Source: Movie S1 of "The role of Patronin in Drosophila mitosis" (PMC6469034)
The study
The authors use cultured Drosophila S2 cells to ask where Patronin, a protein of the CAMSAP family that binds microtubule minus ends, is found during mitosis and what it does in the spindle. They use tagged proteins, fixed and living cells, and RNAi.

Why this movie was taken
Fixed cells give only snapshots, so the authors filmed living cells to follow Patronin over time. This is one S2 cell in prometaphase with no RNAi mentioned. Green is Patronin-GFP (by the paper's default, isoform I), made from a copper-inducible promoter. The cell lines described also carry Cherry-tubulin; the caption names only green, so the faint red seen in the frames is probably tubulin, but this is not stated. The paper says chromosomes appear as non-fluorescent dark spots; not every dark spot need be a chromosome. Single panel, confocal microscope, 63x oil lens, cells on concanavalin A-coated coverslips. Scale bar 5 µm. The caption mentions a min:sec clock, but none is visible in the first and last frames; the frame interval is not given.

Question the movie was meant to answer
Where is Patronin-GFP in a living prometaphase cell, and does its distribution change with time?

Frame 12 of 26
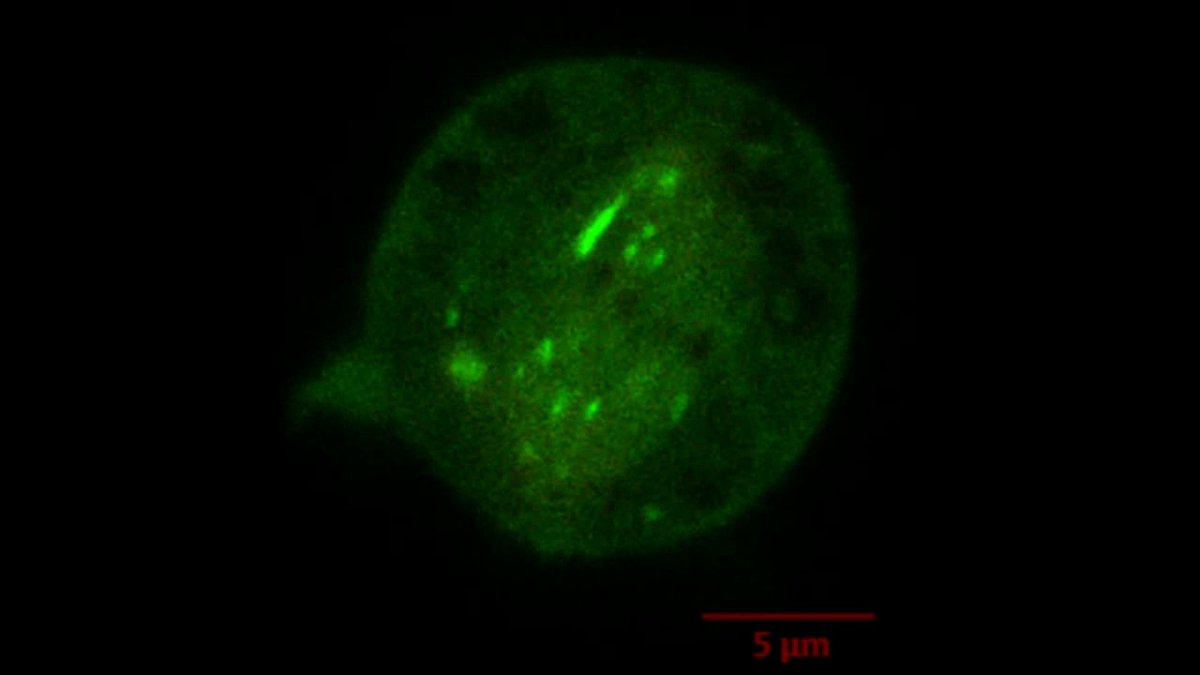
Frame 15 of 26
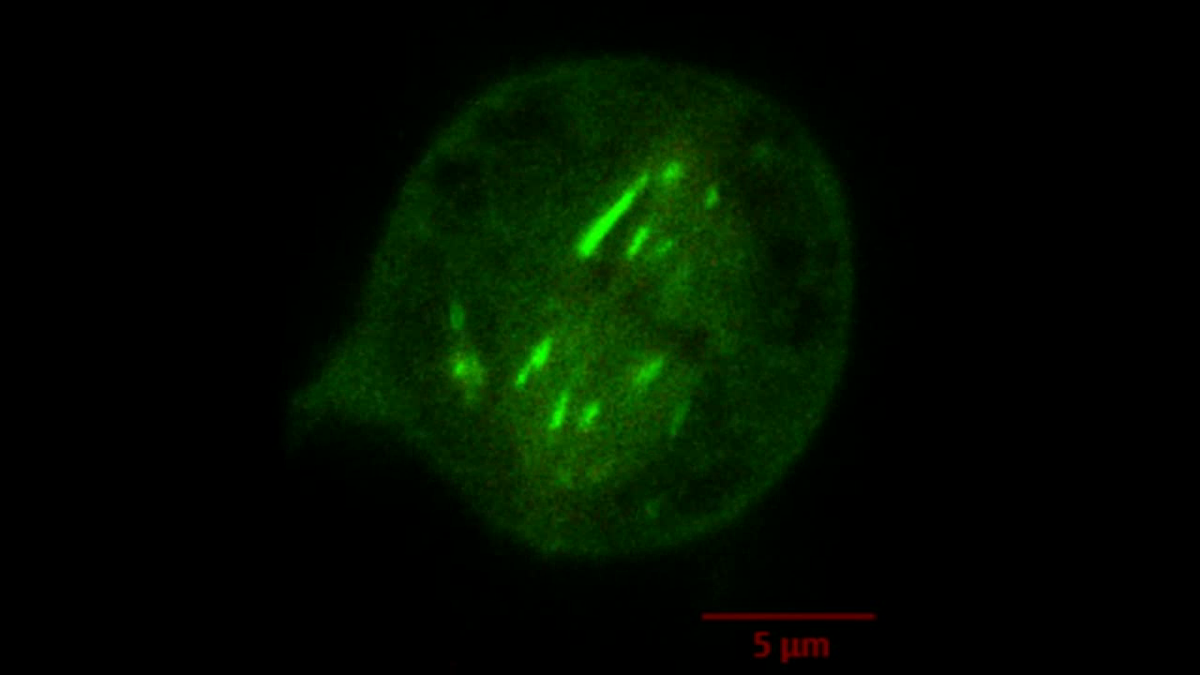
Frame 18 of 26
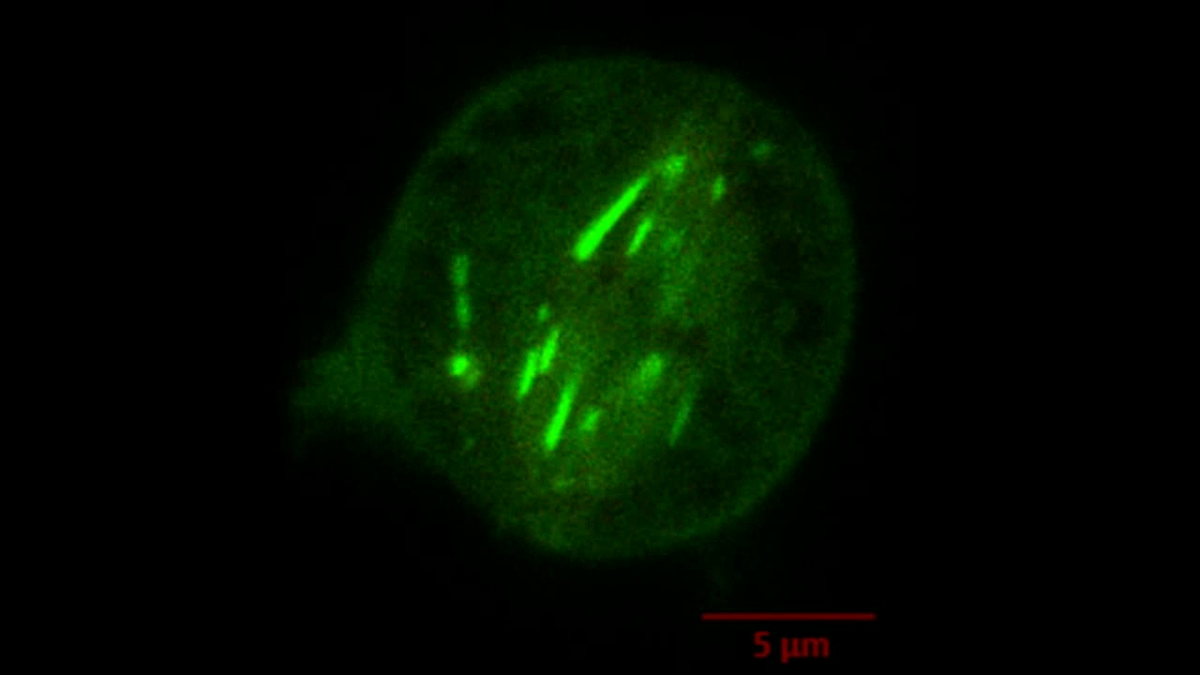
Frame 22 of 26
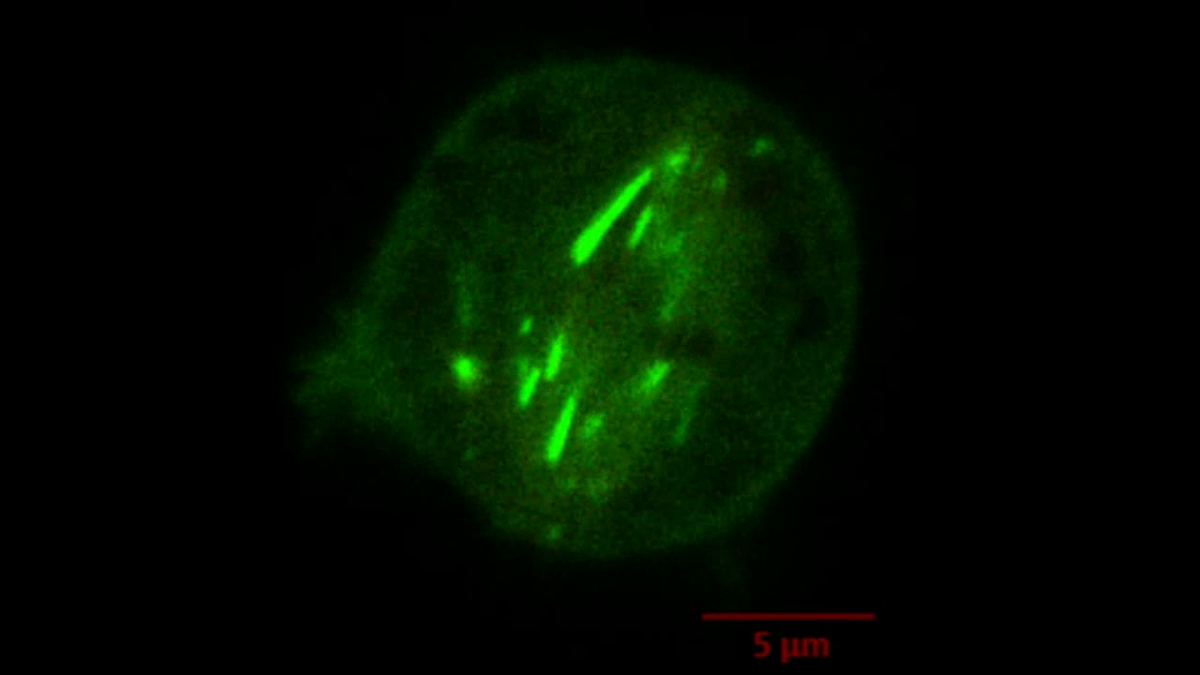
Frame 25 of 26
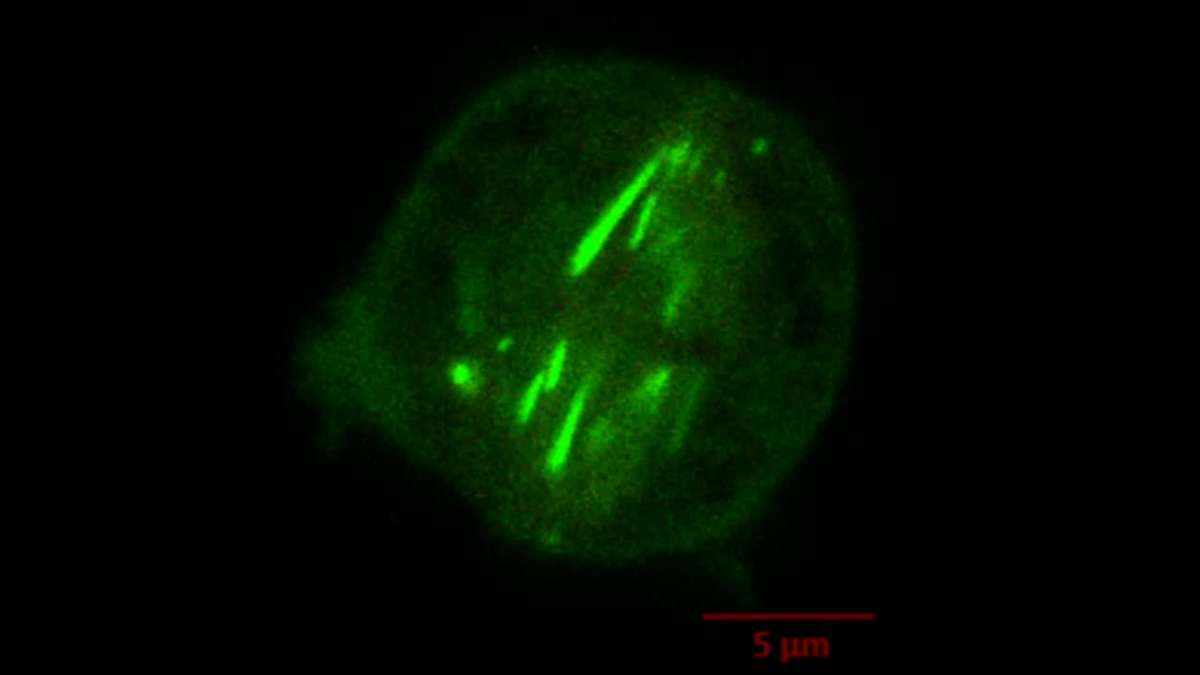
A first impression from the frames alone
A Patronin punctum leaves the chromosome-side flank and travels steadily toward the extra-spindle patch. Seen: a small punctum appears beside the dark row at about frame 17. It then moves outward in every new frame, roughly 1.5 µm in total, while neighbouring rods shift only a few tenths of a µm, mostly along the spindle axis. Its path points at the compact patch, and by frame 25 it is slightly elongated along that path. Established: dynein and kinesin-14 can haul microtubule minus ends along other microtubules. Inference: this may be a Patronin-capped short microtubule or stray fibre being reeled toward a competing microtubule-organizing site, or Patronin cargo moving on a bridge between spindle and patch. Oblique motion through the focal plane, or a passing vesicle, is also possible.

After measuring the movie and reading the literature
One Patronin spot travels towards a side focus
In one dividing fly cell, a single small spot of the microtubule-end protein Patronin starts beside the chromosomes and moves steadily about 1.8 µm towards what looks like a small extra microtubule focus beside the spindle, but the film does not show what moves it.

What cannot be tested comes first: there is no centrosome marker, no tubulin signal good enough to show a fibre under the spot, no depth information and no motor knockdown. The movement is seen; its cause is not. It is one spot in one cell.

This S2 cell has a compact patch left of the spindle. Red signal, presumably tubulin, is there from the first frames, nearly as strong as at the lower pole and joined to it. A Patronin line later appears above it. A small extra microtubule focus is the likely reading. It need not be a centrosome: the paper finds Patronin bundles kept apart from Spd2-marked centrosomes in prometaphase.

The first reader saw a spot leave the chromosome flank for this patch. The pixels agree. Ten of 26 frames are repeats. In six distinct images the spot moves 0.31-0.48 µm per step, 1.83 µm net, almost straight, and the gap to the patch shrinks at 5 of 5 steps, from 3.10 to 1.54 µm. It has not arrived at the end. Drift is much smaller than the steps. It is the fastest of 22 lasting tracks. It may begin faintly at frames 13-15.

The stills in Fig. 3 suggest about 15 s per distinct image, giving about 1.5 µm/min, close to the paper's 1.44 +/- 0.16 µm/min for Patronin fronts. This supports an ordinary poleward Patronin cohort that goes to a side focus. But a check on the cell's own rods partly speaks against that: in the same frames, five of five traceable rod fronts advance only 0.08-0.18 µm per step, two to four times slower than the spot. One rod was as fast earlier, about 0.41, and rods stop near poles in the paper's account, so flux is weakened, not excluded.

The spot's long axis is also not along its path at first. It lies near the neighbouring rods' direction, 103-122 degrees in frames 17-23, and turns to 139 degrees only in the last image. That could be a short fibre swinging round, but the spot is near the optical limit. A bridge was sought and not found; the same test finds only one of three visible fibres, so this says little.

The nearest known results are the source paper and its follow-up, which suggests minus-end motors and/or flux, and CAMSAP1-marked minus ends pulled poleward by dynein after laser cutting in mammalian cells. What is left as new is one isolated dot aimed at a side focus. I rate ordinary poleward movement 0.45 and motor hauling 0.3. Fast z-stacks with tubulin and centrosome markers, and dynein or Ncd RNAi, would decide.

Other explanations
1) Dynein or kinesin-14 hauling a capped short microtubule or stray fibre to the patch (first reader): about 0.3. For: outruns all 5 traced rod fronts, does not slow, turns towards its path in the last image. Against: no bridge seen; speed also fits the reported Patronin fronts; overlaps with the lead and cannot be separated here. 2) Patronin-positive vesicle, aggregate or other cargo: about 0.13. For: compact, near the optical limit, axis not along its path for four images. Against: appears beside the chromosomes during the seed period, axis near that of neighbouring rods (103-122 deg against 111-123 deg). 3) Oblique fibre cut by the focal plane, or focus change: about 0.1. For: single plane, cell shape and left fibre change. Against: nearby rods do not move likewise; size and brightness stable in frames 20-25. 4) Noise, compression, drift or spliced frames: about 0.02; against it fit error, contrast, drift and removal of repeats.

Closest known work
Nearest: PMC6469034 (source, opened): same cell; seed fronts move poleward at a similar speed; what is left as new is one isolated dot, without a stretch, heading for a side focus. PMC9323100 (opened, passages): same group confirms bright signals extending to poles, possibly driven by minus-end-directed motors and/or flux, and cites the model in which kinetochore-driven bundles push minus ends outward and then join astral microtubules; no side-focus spot in the passages read. PMC5706958 (opened, passages): GFP-CAMSAP1 on laser-made k-fibre minus ends moves poleward under dynein, dependent on NuMA; mammalian, after ablation. PMC11812572 (abstract only): dynein/dynactin/NuMA carries minus ends to other minus ends in vitro.

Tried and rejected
Drift, splicing, repeats: repeats removed, motion remains. Bridge test: on the spot-to-patch line red excess 0.15 early and 0.67 late, green 12.5 late, all inside the random-line ranges. It is uninformative: the red measure finds only 1 of 3 clearly visible green fibres (top rod, late, 2.21 against a 1.98 limit, possibly colour bleed), so absence of a bridge is not shown. Green just ahead of the spot is not consistently above both flanks. Red over late rods may be colour bleed, so early patch red was used. Rod fronts: my first top-rod trace was faulty; redone in a check, where the rods near (543,381) (merging) and the patch itself are excluded. Low-threshold tracking was mostly noise, redone in a check. The aim at the patch was noticed before testing, so the agreement in direction is post hoc.

